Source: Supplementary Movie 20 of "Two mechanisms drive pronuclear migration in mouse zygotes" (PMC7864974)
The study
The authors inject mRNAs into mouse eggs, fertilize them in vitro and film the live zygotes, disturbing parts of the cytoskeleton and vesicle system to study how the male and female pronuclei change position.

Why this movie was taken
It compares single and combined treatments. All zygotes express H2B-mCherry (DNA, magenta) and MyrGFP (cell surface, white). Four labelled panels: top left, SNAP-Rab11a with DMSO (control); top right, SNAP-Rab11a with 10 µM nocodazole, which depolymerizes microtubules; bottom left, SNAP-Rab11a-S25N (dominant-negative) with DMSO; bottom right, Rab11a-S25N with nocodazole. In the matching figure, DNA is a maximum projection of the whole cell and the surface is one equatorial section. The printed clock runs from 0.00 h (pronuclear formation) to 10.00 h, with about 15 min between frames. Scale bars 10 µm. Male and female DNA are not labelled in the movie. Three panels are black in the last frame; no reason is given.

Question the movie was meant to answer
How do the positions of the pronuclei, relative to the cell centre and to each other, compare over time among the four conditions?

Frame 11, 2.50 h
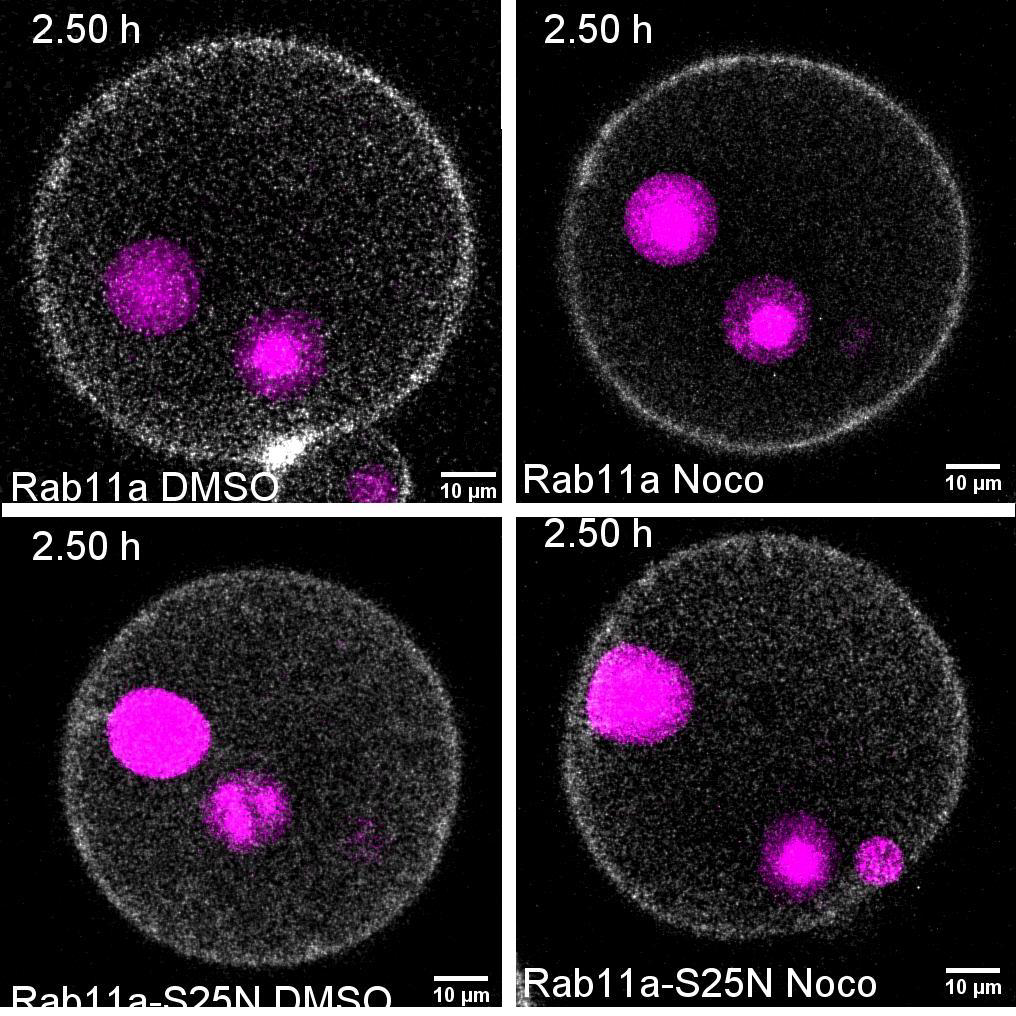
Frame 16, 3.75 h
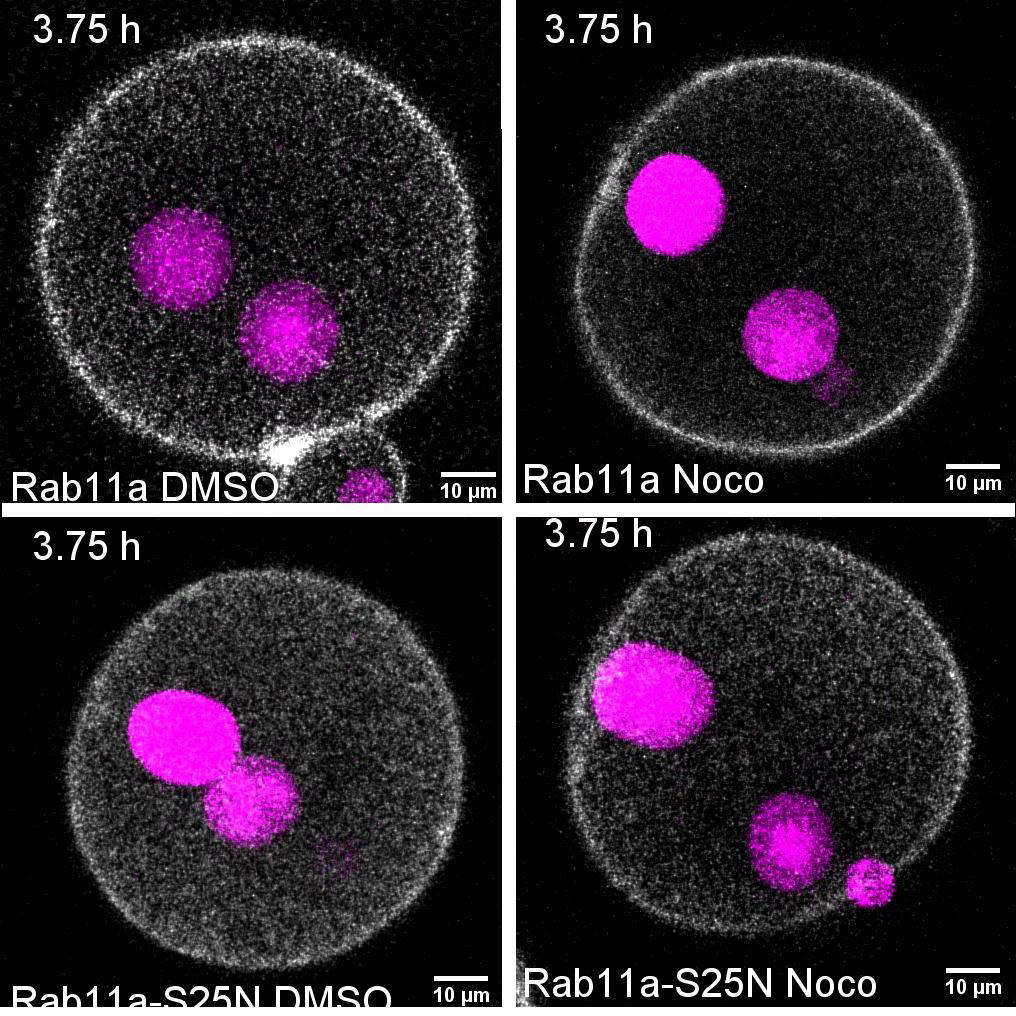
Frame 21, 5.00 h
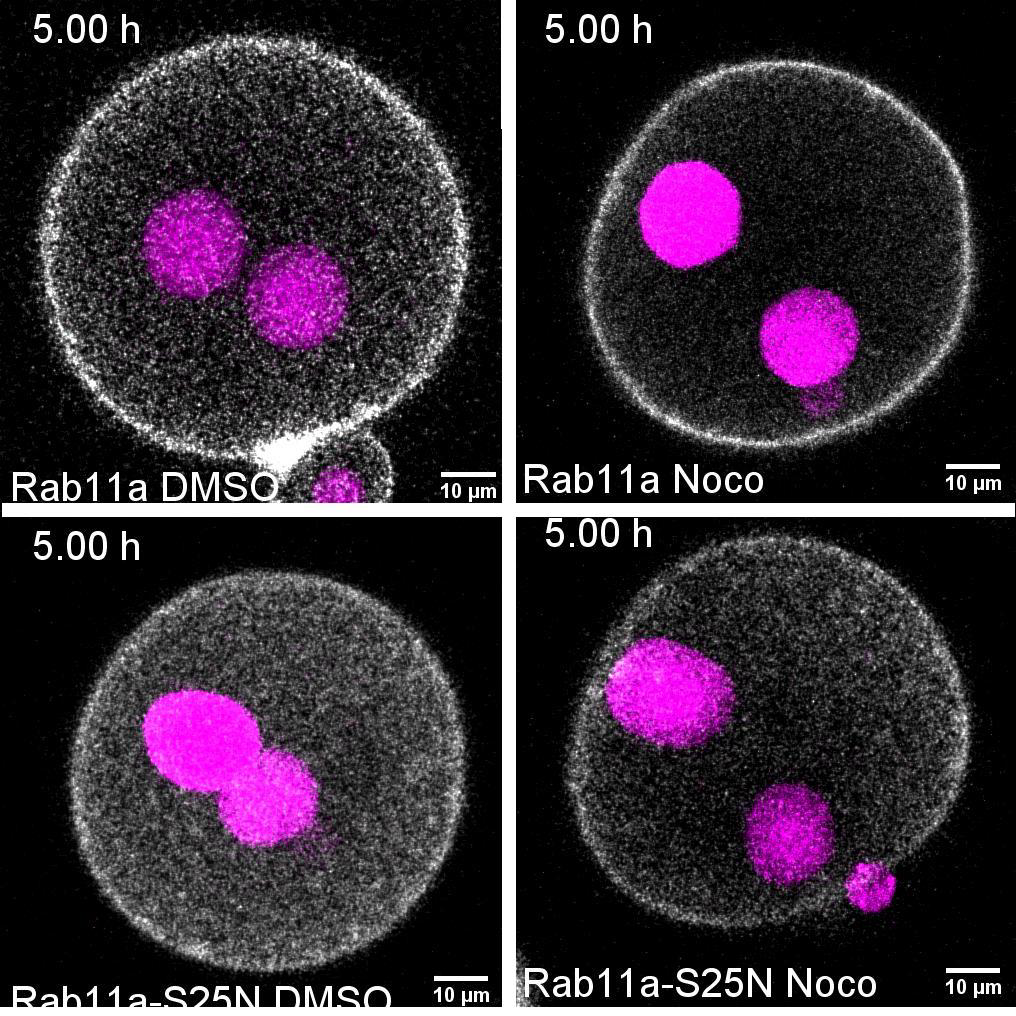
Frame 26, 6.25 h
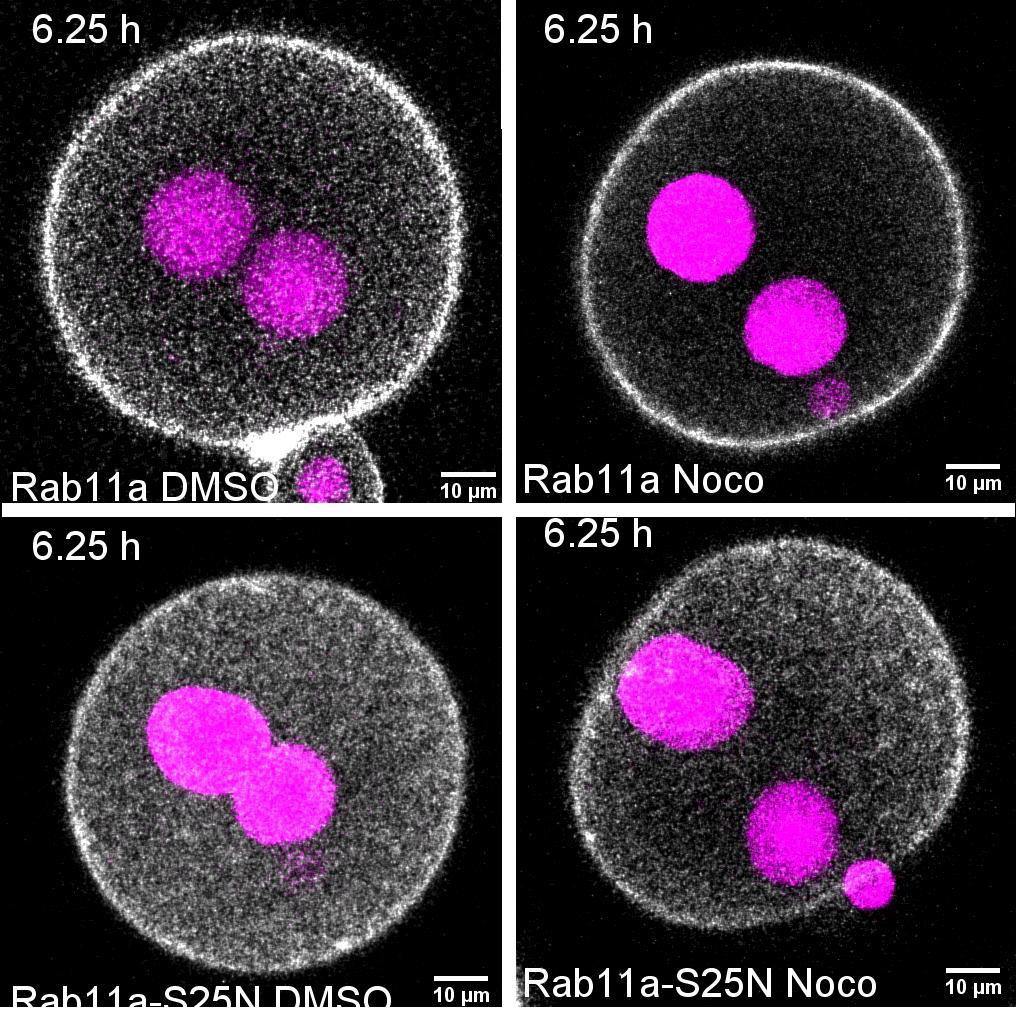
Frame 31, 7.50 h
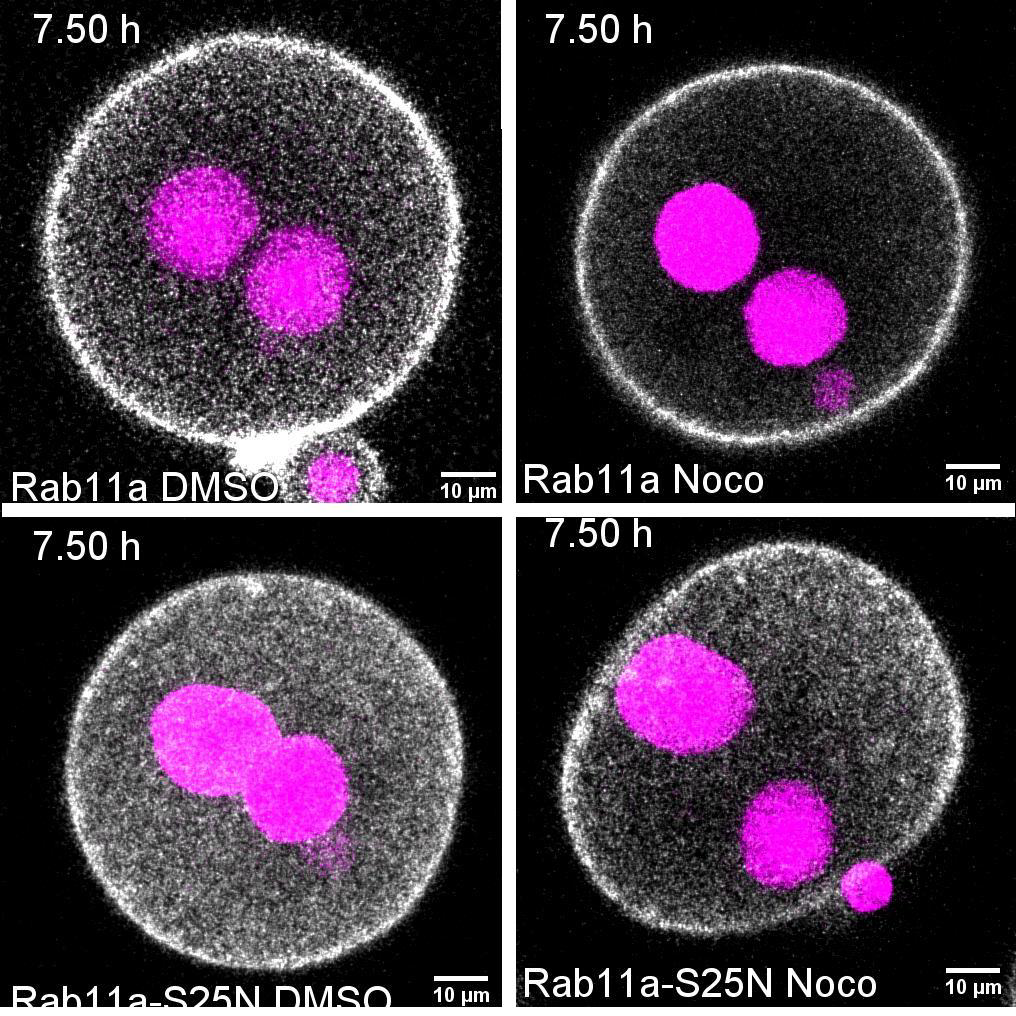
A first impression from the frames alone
Reversible flattening of the egg surface beside the male while it is closest to the cortex. The egg is nearly round at about 2.5 h. At about 3.75-5.00 h the side next to the male becomes straighter, while the male's gap from the cortex is small. By 6.50-7.50 h, as the male moves inward, the outline is rounder again. The timing suggests mechanical coupling: the male, or actin around it, may pull on or soften the nearby cortex without microtubules. The double-treated egg, whose male never leaves, shows a lasting version. The cortex may be a participant in the setback rather than only a boundary. Whole-egg shape change or rotation are alternatives.

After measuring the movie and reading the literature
Egg flattens beside the male, then rounds again
In one mouse egg whose microtubules were dissolved, the side next to the sperm-derived nucleus flattened for a few hours and rounded up again, but a second side flattened later, a milder version occurs in an egg with intact microtubules, and what causes it was not tested.

What this movie cannot test comes first: the cause. It holds one single-nocodazole egg, one optical section, no visible zona and no actin or myosin.

The observation is real. In that egg the surface beside the male is close to circular until about 2.75 h, flattens from 3.0 h, is flattest at 4.25 h and is round again by about 6.75-7 h. Curvature there goes 0.94, down to 0.50, then 0.98, with 1 a circle, and a second outline method agrees. The male first slips outward by about 3.6 µm and later moves in.

It is not peculiar to nocodazole. A mild reversible flat (0.95, 0.85, 0.99) lies beside the male in the Rab11a-S25N egg with microtubules, though weaker by the second outline. In all, 3 of 4 eggs here show male-side flattening of some kind, but 0 of 1 nocodazole egg in Movie 15 does.

Nor is it peculiar to the male. Later a second flat forms on the female side, where the polar body has just arrived. Female and polar body lie in the same direction there, so the movie cannot say which matters. Elsewhere eggs are flattened beside polar bodies, also without drug.

My first reading, one squeeze of the whole egg, did not survive intact: the two flats are asynchronous (rho 0.02-0.13). The membrane thickening on the male-side flat was already there before the flattening, so it is not a sufficient trigger.

Coupling to the pronuclei gains something: each side follows its own pronucleus's gap (0.82 and 0.66) and not the other's (-0.13 and 0.30), gap leads curvature slightly, and the male leaves before the surface recovers. But a flatter surface itself shortens the gap. Measured against an undeformed circle, the correlations fall to 0.48 and 0.27. In the double-treated egg the relation has the opposite sign, and a close male in Movie 3 has no flat.

I therefore favour, at about even odds, ordinary slow zygote shape change in which sides flatten in turn. PMC8713988 describes such rounder-distorted-rounder cycles in 15/18 untreated CD1 zygotes. The source legend of Fig. 9 reports squeezed shapes in 10/27 double-treated eggs, and Fig. 9a shows this egg at 4 h, flatter beside the male, without comment. What is left as new is a timing in one egg. Three-dimensional outlines of many zygotes, with zona and polar bodies seen, would decide it.

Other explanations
1) Pronucleus-cortex coupling without microtubules (about 27%). For: the male moves out about 3.6 µm (frames 9-15), flattening starts in the same 15-min step as the main outward move, gap leads curvature by 0-2 frames (rho 0.82-0.87), and the male leaves before the surface recovers. Each pronucleus's side also follows its own gap (male 0.82, female 0.66) and not the other's (-0.13 and 0.30). Male-side flattening in 3 of 4 eggs. Against: the gap includes the surface shift; with an undeformed circle rho is 0.48 (male) and 0.27, p = 0.16 (female), and with centre distance -0.36 and -0.07. Similar centre distances in frames 4-8 went with curvature 0.85-0.96; gap 22 px gave 1.00 at frame 3 and 0.83 at frame 14. Close males without a flat in Movie 3 S25N. In the double-treated egg gap vs curvature has the opposite sign (-0.55) and the flat deepens while the male moves towards the centre.
2) Reverse causation, surface pushes the male (about 13%). For: centre distance nearly constant in frames 13-18 while the surface comes in 13 px; double-treated egg; the source legend says squeezing may push pronuclei inward. Against: frames 18-26, male moves in 33 px while the surface stays at 178-182 px.
3) Out-of-plane rotation or section drift (about 10%). For: polar-body spot crosses the face; mean radius 198 to 188 px. Against in-plane rotation: male turns +26°, female -34°. Out-of-plane not excluded.
4) Male-side outline artefact: excluded by two methods.

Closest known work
Nearest: PMC8713988 (opened). Untreated mouse zygotes go rounder-distorted-rounder; isolated interphase cycles in 15/18 CD1 zygotes; diameter changes 2.7-14.8 µm over all stages. Same: reversible distortion of comparable size in interphase. Differs: no nocodazole, not related to the distance of a pronucleus. Left as new: only the timing of one flat relative to the male's setback and return, in one egg.
PMC4725770 (opened): Myosin-Vb-tail zygotes deform massively with cortical pronuclei; authors suggest deformation does not cause the positioning defect. Differs: other perturbation.
PMC7864974 (source, opened): squeezed shape in 10/27 double-treated eggs. Differs: reversible single-drug case not described in passages read.
PMC8982894 (opened): zygote contractions with about 150 s period, far faster.
PMC10569601 (abstract only): microtubules oppose cortical ingression in C. elegans oocytes.

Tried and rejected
Single global squeeze: tested, not supported, flats asynchronous. Male-side tracing artefact: two outlines agree. Rigid in-plane rotation: male and female turn opposite ways. Gap correlation as proof of coupling: falls when an undeformed circle replaces the real surface. Membrane remnant as sole trigger: present before flattening. Rab11a DMSO flat near 90°: coincides with a bright membrane patch, but label masking adjoins it. Rapid contraction wave: wrong time scale. Male tracking after label merging (Rab11a DMSO from frame 23, S25N DMSO by frame 16) was not used; the S25N DMSO value after that is at a fixed direction. Not runnable: 3D outline, zona, actin/myosin, more eggs.

